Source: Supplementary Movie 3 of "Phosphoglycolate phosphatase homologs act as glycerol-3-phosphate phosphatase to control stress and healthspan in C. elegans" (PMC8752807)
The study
The mammalian enzyme can hydrolyse glycerol-3-phosphate to glycerol. The authors delete or overexpress its three worm homologs (pgph-1, -2 and -3) and measure metabolites, fat, stress survival, lifespan and movement with age, on normal or 2% glucose plates.

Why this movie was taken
It belongs to a set of eight representative films of locomotion at day 9, one each for control and three pgph-2 overexpressing lines (oe1, oe4, oe6), on normal (NGM) or 2% glucose plates. This one is line oe4 on NGM, without added glucose. The transgene was injected into wild-type worms. One panel, greyscale, with no fluorescent marker shown; a single worm is in view in the first and last frames. Worms were filmed with a Wormtracker system, for 30 s according to the methods; speed, peristaltic speed and body bends per second were computed from such films. The frames supplied carry no clock or scale bar. The control is in a separate movie.

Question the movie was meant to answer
How does a day 9 worm of this line move on a normal plate?

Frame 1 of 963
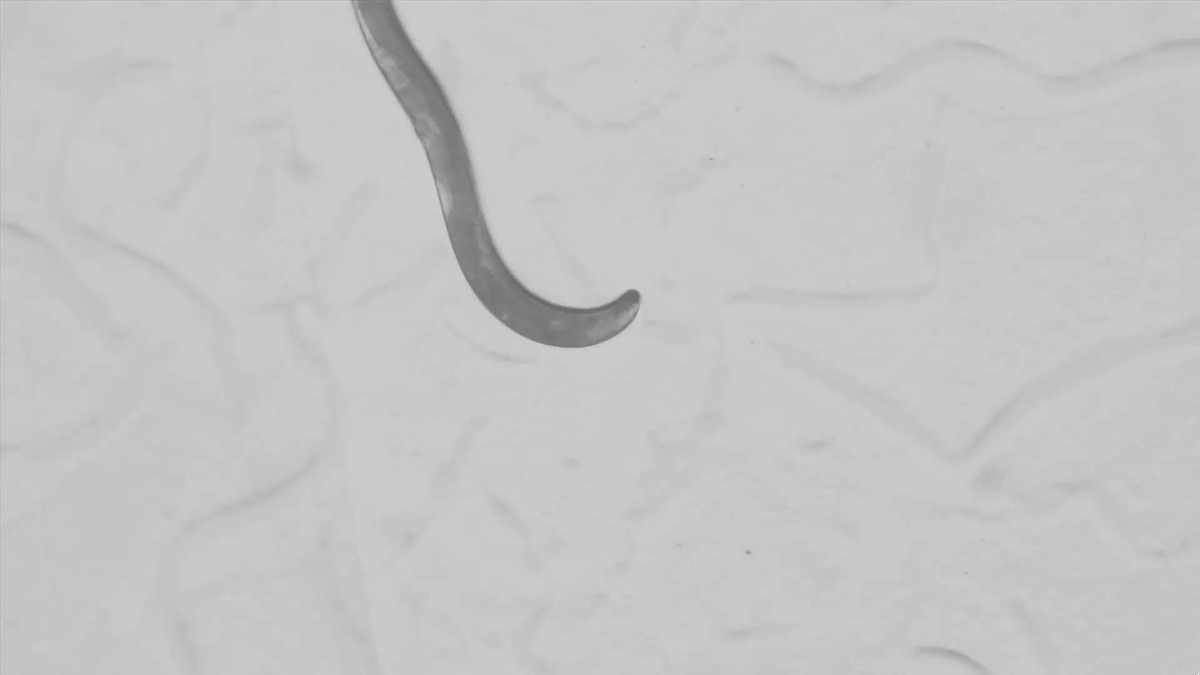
The system is an adult worm, day 9, crawling on agar by passing dorsoventral bends along its body. Four strips of body-wall muscle line the cuticle. In work on wild-type worms, excitatory cholinergic motor neurons contract one side while GABAergic neurons relax the opposite side, and stretch feedback helps carry each bend from segment to segment. The pressurised body and elastic cuticle turn these contractions into thrust against the agar.

With age, both muscle and neuromuscular signalling decline, so crawling is a readout of healthspan. This line overexpresses pgph-2, whose product is expected to hydrolyse glycerol-3-phosphate to glycerol, drawing carbon away from lipid synthesis and the glycerol-phosphate shuttle. The film tests how well such a worm still moves without added glucose.

The worm now holds a smooth S-shaped posture, with a deep bend at the end in view, so its muscles can still shorten strongly on one side. That end is probably the head, since it is blunt and paler at the tip, whereas a hermaphrodite tail tapers to a fine point. The other end lies outside the field. Wavy grooves in the surface record earlier crawling, though not necessarily by this animal. One posture cannot give speed or direction.

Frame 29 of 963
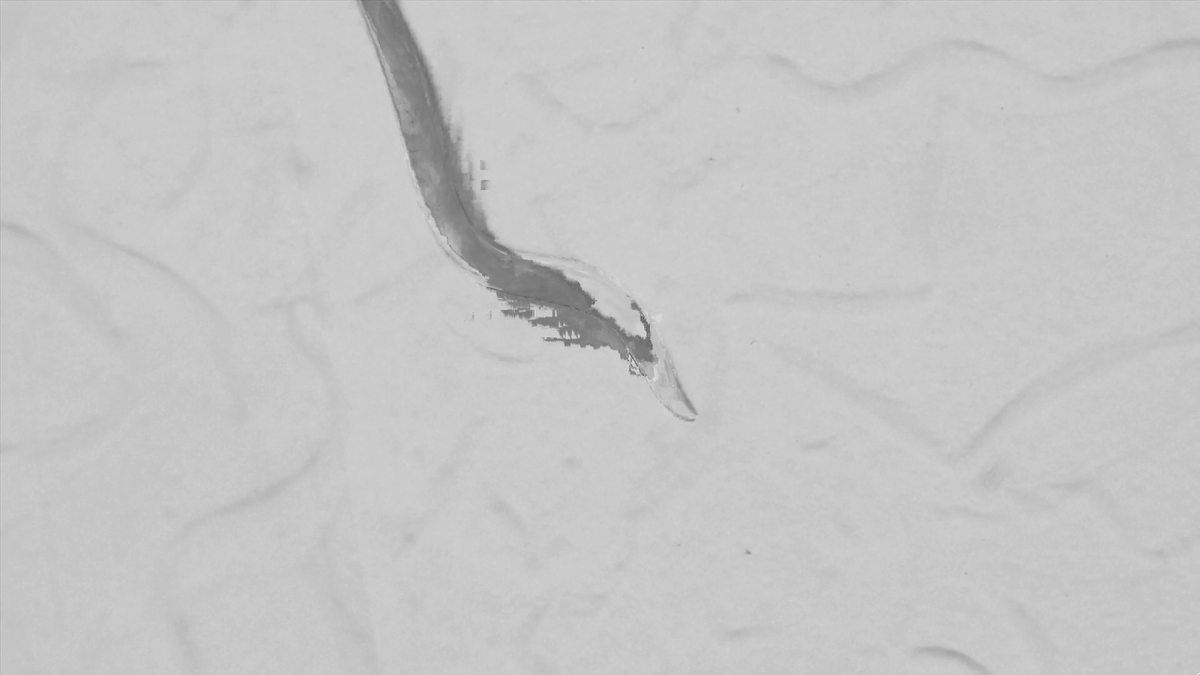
The worm is pushing its front end forward, with a counter-bend standing out behind it. Its faint true outline already points opposite to the first curl by frame 3, and the neck has taken a new shape with it. A change of the whole head and neck within two frames, less than 0.1 s if the film spans 30 s, is far faster than crawling bends normally form. Frame 1 therefore probably belongs to another moment, and no bend reversal should be credited to muscle here.

What can be followed is the steady movement afterwards: the tip advances by roughly one body width up to frame 29. The tip leading the advance strengthens its identification as the head, although a backing worm would lead with its tail.

So this day 9 animal gains ground while holding opposing bends, presumably with dorsal and ventral muscle shortening at different places along the body. The ragged dark patches are video-decoding remnants of its earlier posture, not tissue damage.

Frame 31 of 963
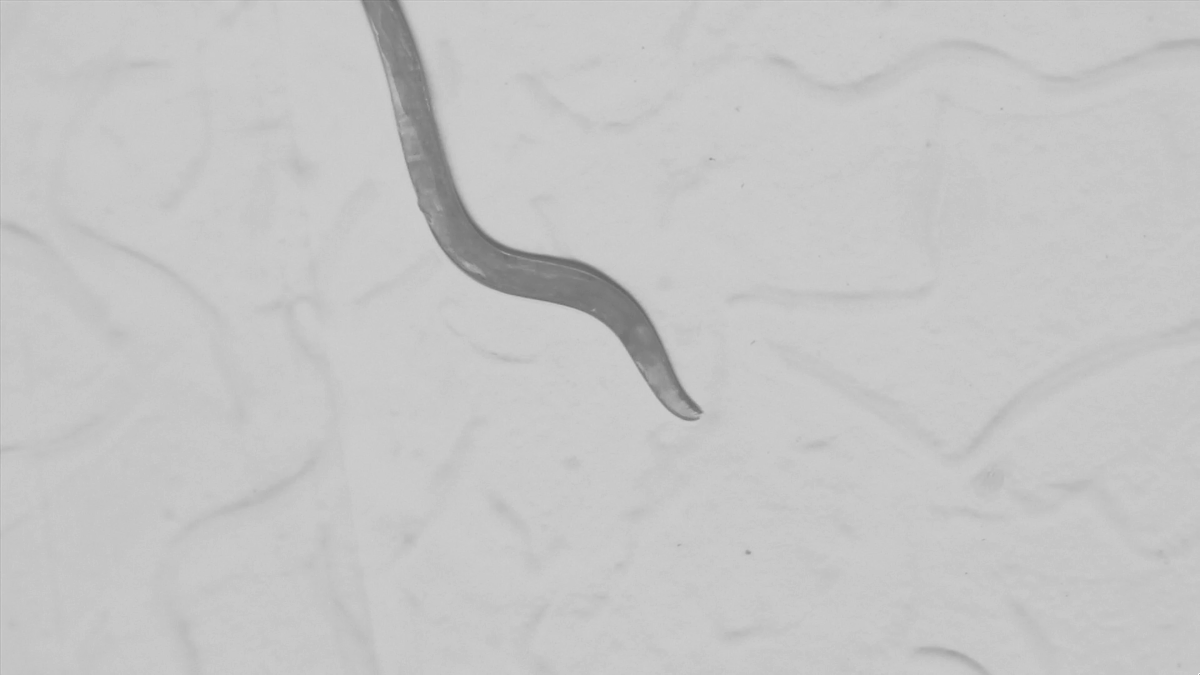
The worm barely moves over these two frames, gaining at most a small fraction of a body width at its tip, but the refreshed image now shows its anatomy. The body is intact and smoothly curved, which confirms that the ragged patches were decoding remnants.

The leading end is very likely the head: it is blunt and pale, with a rounded pale spot about two body widths back, where the pharynx's terminal bulb would be expected. The darker trunk behind it is mostly intestine and gonad. A small notch in the cuticle about seven widths back is probably the vulva, near mid-body.

If so, the vulval side is ventral, and the worm is shortening ventral muscle in the bend behind the head and dorsal muscle in the bend nearer the vulva, while the nose tilts dorsally. The dorsal and ventral muscle fields therefore still hold opposing bends, although these two frames cannot give a wave speed.

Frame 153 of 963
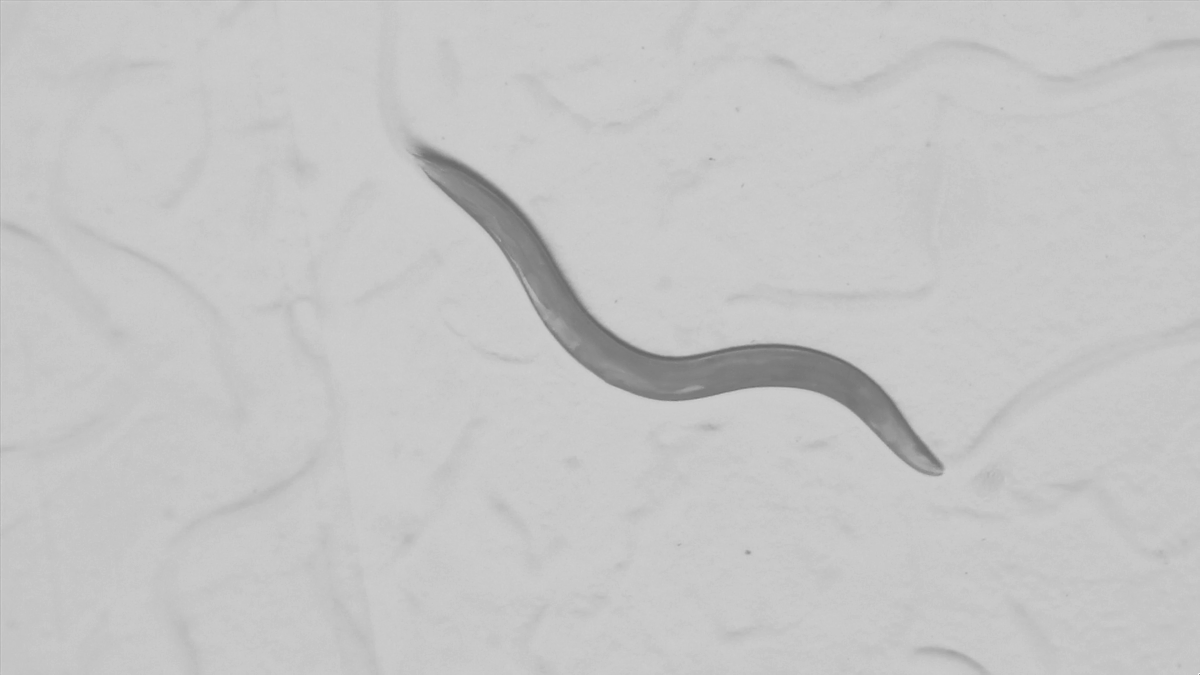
The worm is crawling forward by sending bends from head to tail. Its head swings dorsally until about frame 92, then ventrally, and by frame 153 a ventral bend again lies behind the head, so roughly one cycle is complete. The dorsal bend formed in between passes back to mid-body while the trunk slides through it. This bend slips back over the agar by a little over one body width while the trunk gains almost three, so grip is useful but incomplete. Motor neurons are still passing activity backward in sequence, and the tail follows the trunk's groove.

The trailing end now enters view, finely tapered, which settles it as the tail. With the whole body visible, the notch travels with the worm just past mid-body, as a vulva should.

The worm gains a little over a third of its length and quickens as it goes. If the film spans 30 s, its pace rises from about 0.05 to 0.13 body lengths per second, averaging roughly 0.1. Neuromuscular coordination is thus intact at day 9, but crediting pgph-2 requires the control.

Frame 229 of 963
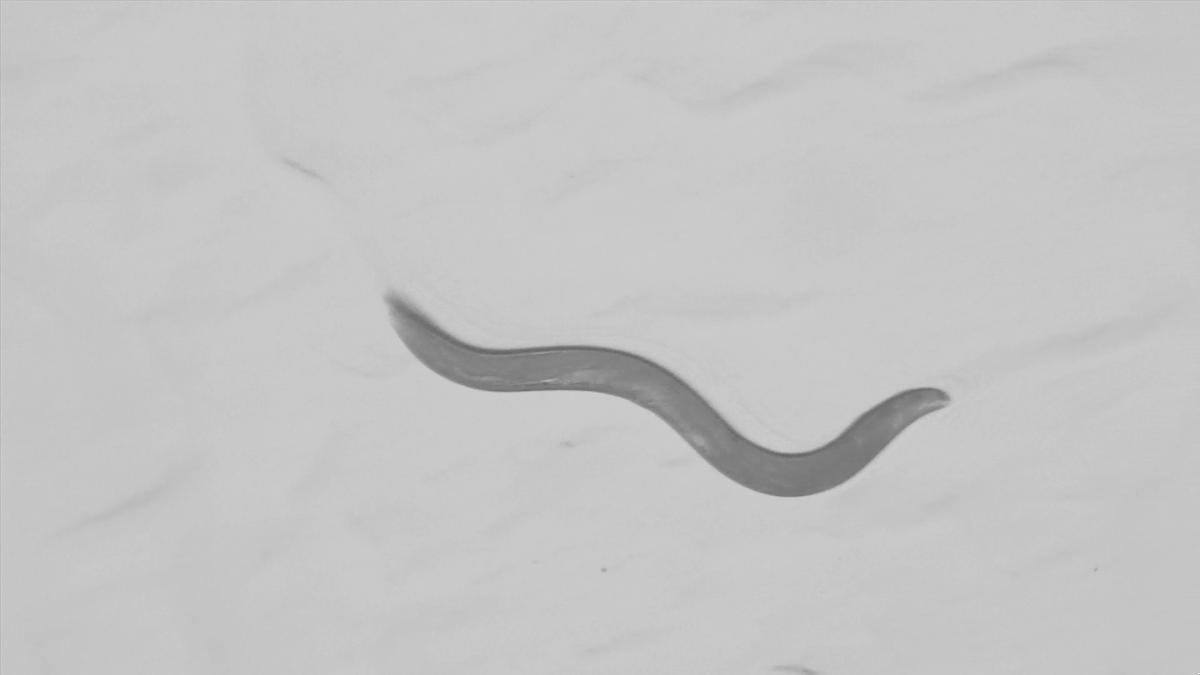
The worm keeps crawling forward, but its head now moves partly independently of the trunk wave. The head swings dorsally, flicks ventrally around frames 187–191, then sweeps into a deeper dorsal bend by frame 216. The ventral flick leaves no lasting ventral bend behind it. In wild-type worms, head motor neurons can drive such exploratory swings separately from the trunk circuit, so this is probably sampling or steering, not faulty coordination.

The trunk advances steadily until about frame 191, then stands still for roughly 0.4 s (assuming 30 s overall) while the flick relaxes. It moves on at its former pace from about frame 205, while the dorsal sweep is still deepening. The microscope view also shifts at the end, so the worm's apparent step backward is not a reversal.

The dorsal bend that lay near mid-body at frame 153 now sits near the tail. It has slipped back over the agar by roughly one body width, so grip is again incomplete. Net gain is about a quarter of a body length in roughly 2.4 s, similar to the earlier speed. A new ventral turn begins at the nose.

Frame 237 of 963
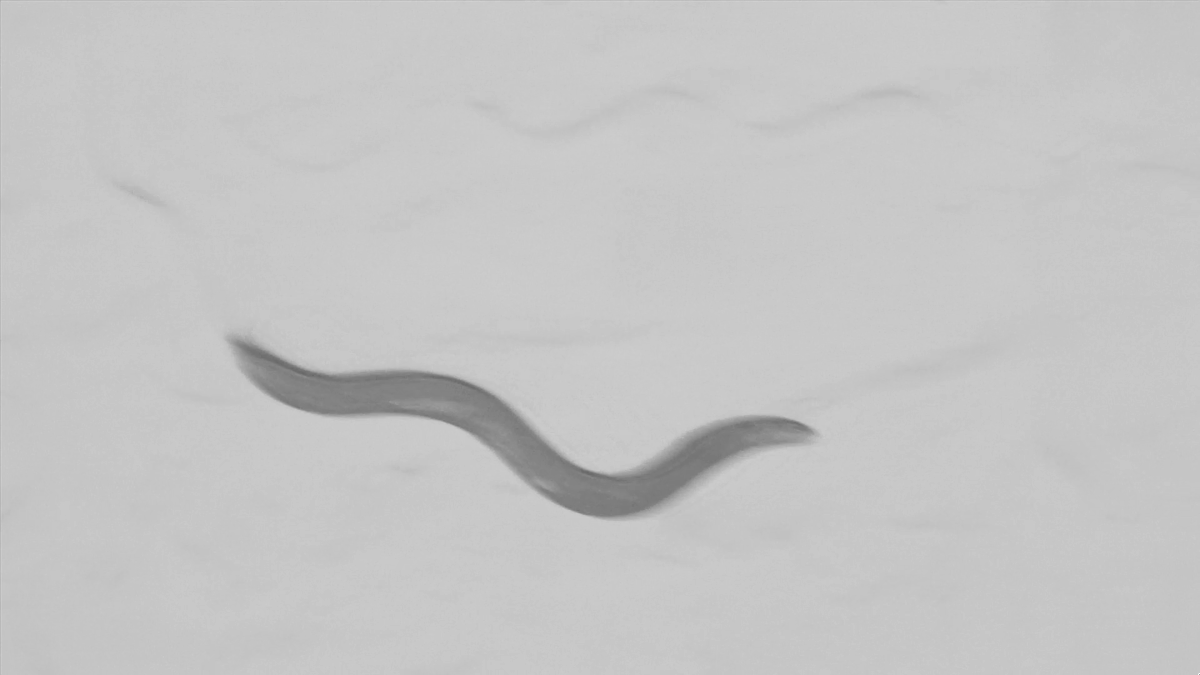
The worm keeps crawling forward while the ventral turn that began at its nose grows into a bend across the head and neck. Ventral muscle there is presumably shortening as the dorsal muscle relaxes, which would start the next half-cycle of the wave. Unlike the brief ventral flick around frame 191, this turn is building, though these frames cannot show whether it will pass into the trunk.

The whole worm appears to slide backward, but the marks in the agar shift with it because the view is still being moved. Measured against those marks, the nose gains a little over half a body width, and the tail tip moves forward by about the same distance along its groove. The deep dorsal bend behind the head stays almost fixed on the agar, so the trunk is still threading through it with little slip. The softened outline is motion blur, not a tremor. Eight frames are too few to show a change in speed.

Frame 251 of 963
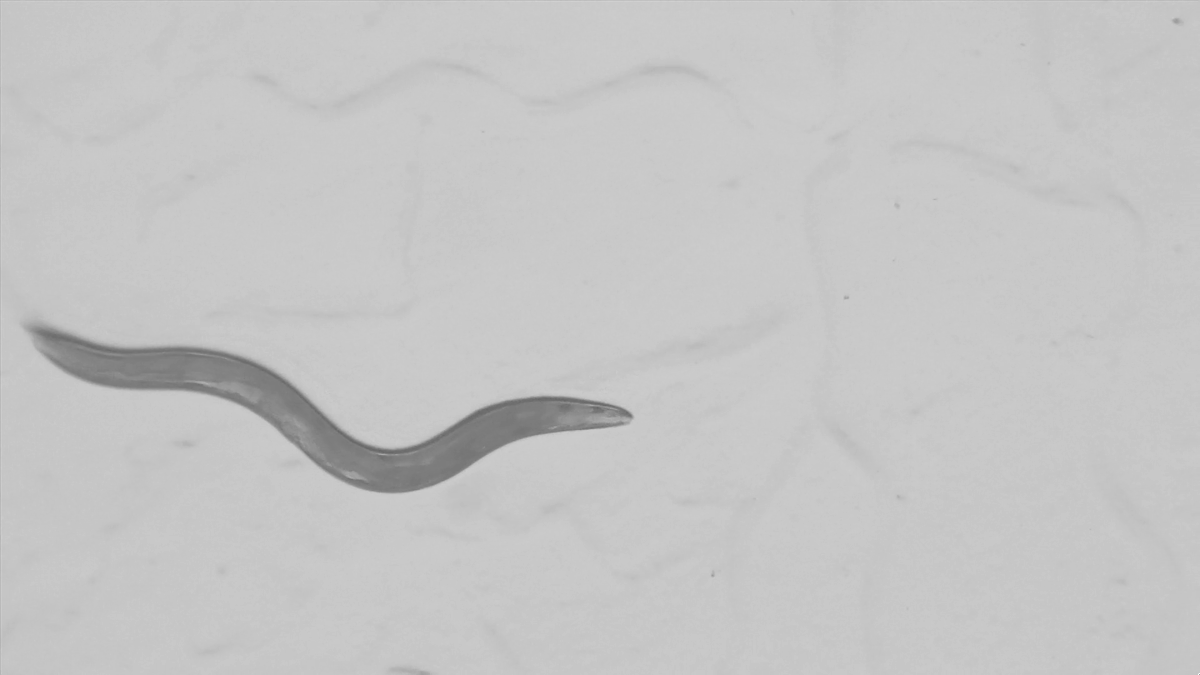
The worm keeps crawling forward, but its nose breaks off the ventral turn, straightens by frame 244, points slightly dorsally at frame 249 and tips ventrally again by frame 251. The neck stays gently bent ventrally throughout, so the swing is confined to the tip and is not a new body bend. In wild-type worms, head motor neurons and muscles produce such small, quick foraging movements on top of crawling, and that is probably the case here. The last note's statement that the ventral turn was building was therefore premature for the nose.

The backward shift is again the moving view. Against the agar marks, the nose gains nearly one body width and the tail tip about half, the difference partly reflecting the straightened head. The deep dorsal bend stays in place as the trunk slides through it, so grip persists. The now-sharp image shows a pale anterior region containing the pharynx, but pumping cannot be judged.

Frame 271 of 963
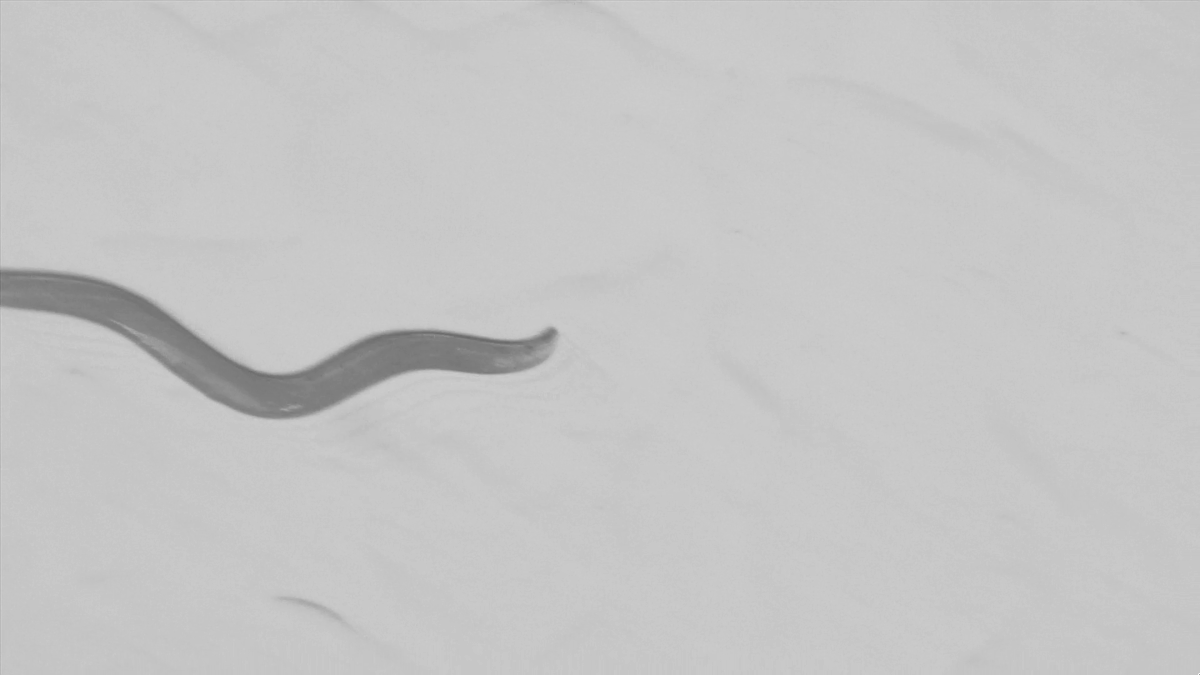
The worm is completing the ventral half of a head swing and starting the opposite one. Its nose dips ventrally until about frame 258, levels out, tilts dorsally by frame 264 and is sharply hooked dorsally by frame 271. Muscle at the tip has probably switched from ventral to dorsal shortening. The hook is still confined to the tip, so it could be another foraging flick or the start of a new dorsal bend.

The ventral bend now stands clearly in the neck, almost fixed on the agar while the head moves past it. It was therefore a real wave, and the frame 237 expectation was right for the neck. At the other end, the old dorsal bend near the tail flattens as the tail draws through it.

While the view is still, up to frame 264, nose and tail each gain about two-thirds of a body width in roughly 0.4 s, again near 0.1 body lengths per second. After that, the view shift pushes the tail out of sight. The nose then mainly swings rather than advances.

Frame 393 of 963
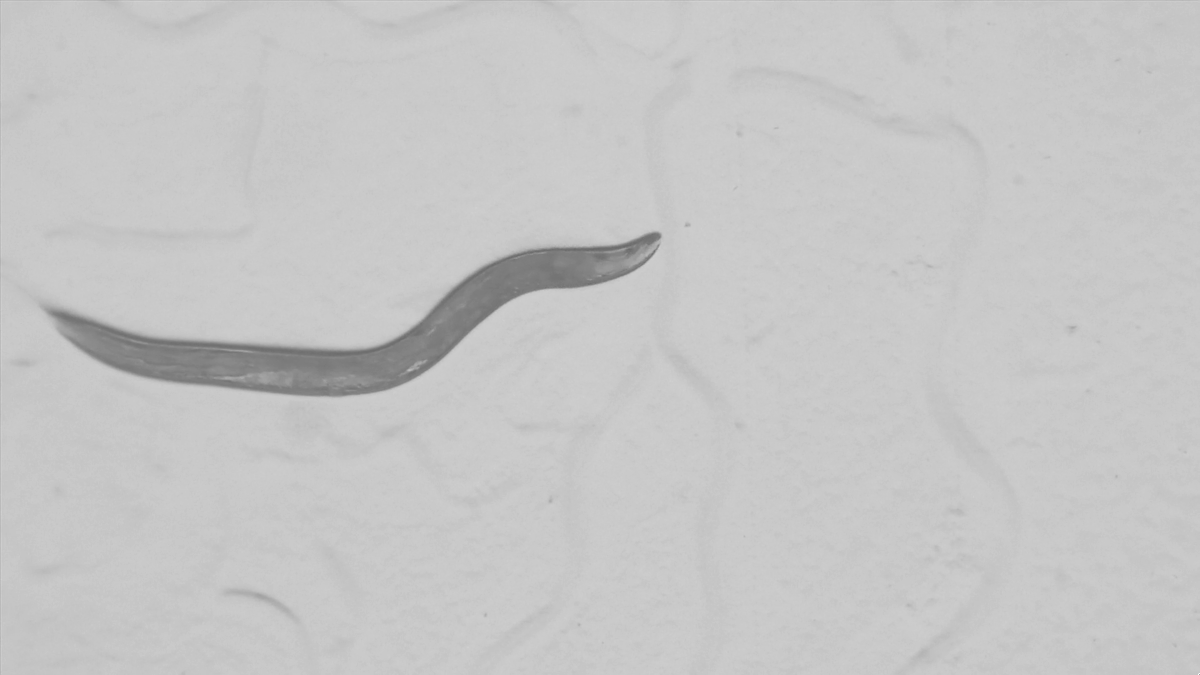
The worm is still crawling forward, but one trunk wave fades while its head builds the next. The nose deepens its dorsal hook, straightens around frame 312, then swings strongly dorsal by frame 332. This bend persists behind the head and builds on a shallow dorsal bend left in the neck by the hook at frame 271. The head then turns ventrally by frame 373, and its tip lifts dorsally again by frame 393, leaving a ventral bend in the neck.

The earlier ventral bend, which the last note called a real wave, does not reach the tail: it flattens in the trunk, and the dorsal bends either side merge into one long, shallow curve. Probably ventral muscle there was driven too weakly or briefly to hold it. This could be dorsal steering or age-related weakness.

The trunk does not pause while the head swings, so the fading wave does not stop propulsion. Allowing for the early view shift, the worm gains about a quarter body length in 3.8 s (again assuming 30 s overall), somewhat slower than before.

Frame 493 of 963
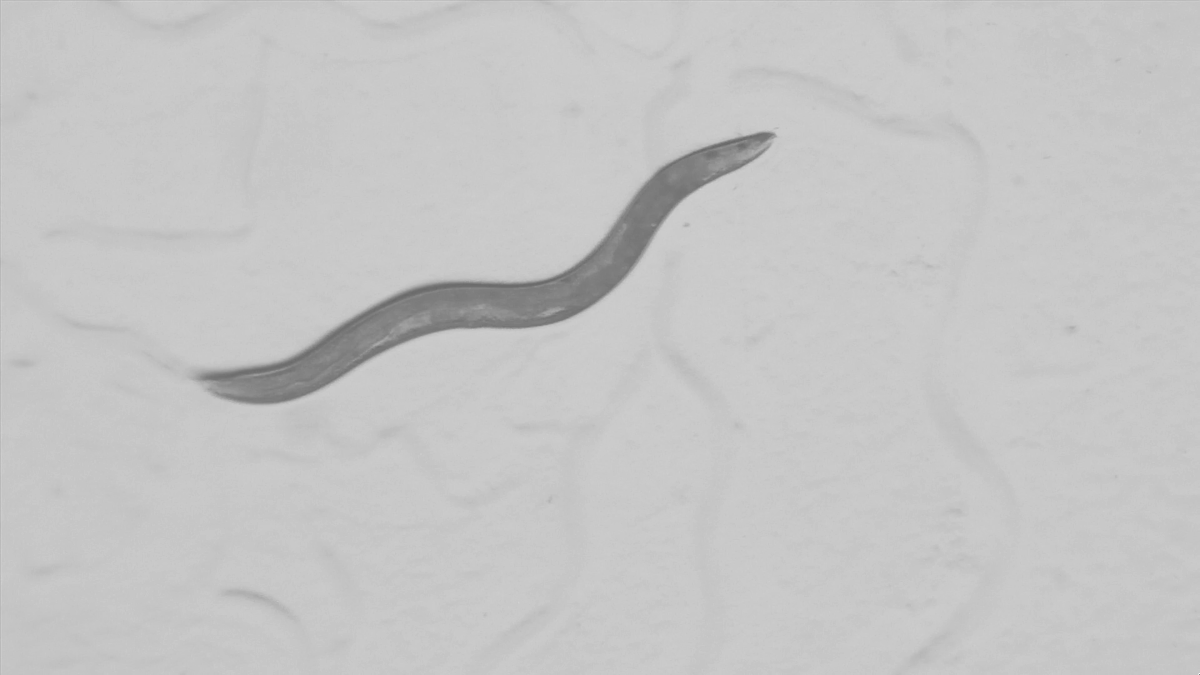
The worm keeps crawling forward and restores a full series of alternating bends along its body. The ventral bend that lay in the neck at frame 393 passes into mid-body. It shallows while the head straightens around frame 443, but persists, so the trunk can still relay a ventral wave. That weakens age-related weakness as the explanation for the wave that faded earlier. Dorsal steering fits better, since the body axis now points more dorsally.

The head's first dorsal hook opens out by frame 443. A much larger dorsal sweep follows by frame 460 and settles as a dorsal bend behind the head, nearly fixed on the agar. The head has turned ventrally by frame 476, presumably as ventral muscle shortens and dorsal muscle relaxes. The older bends slip backward before frame 443, so grip is imperfect during this reorientation.

The tail advances fairly steadily, by about a quarter body length. Assuming 30 s overall, that is roughly 0.08 body lengths per second, close to the previous interval's pace.

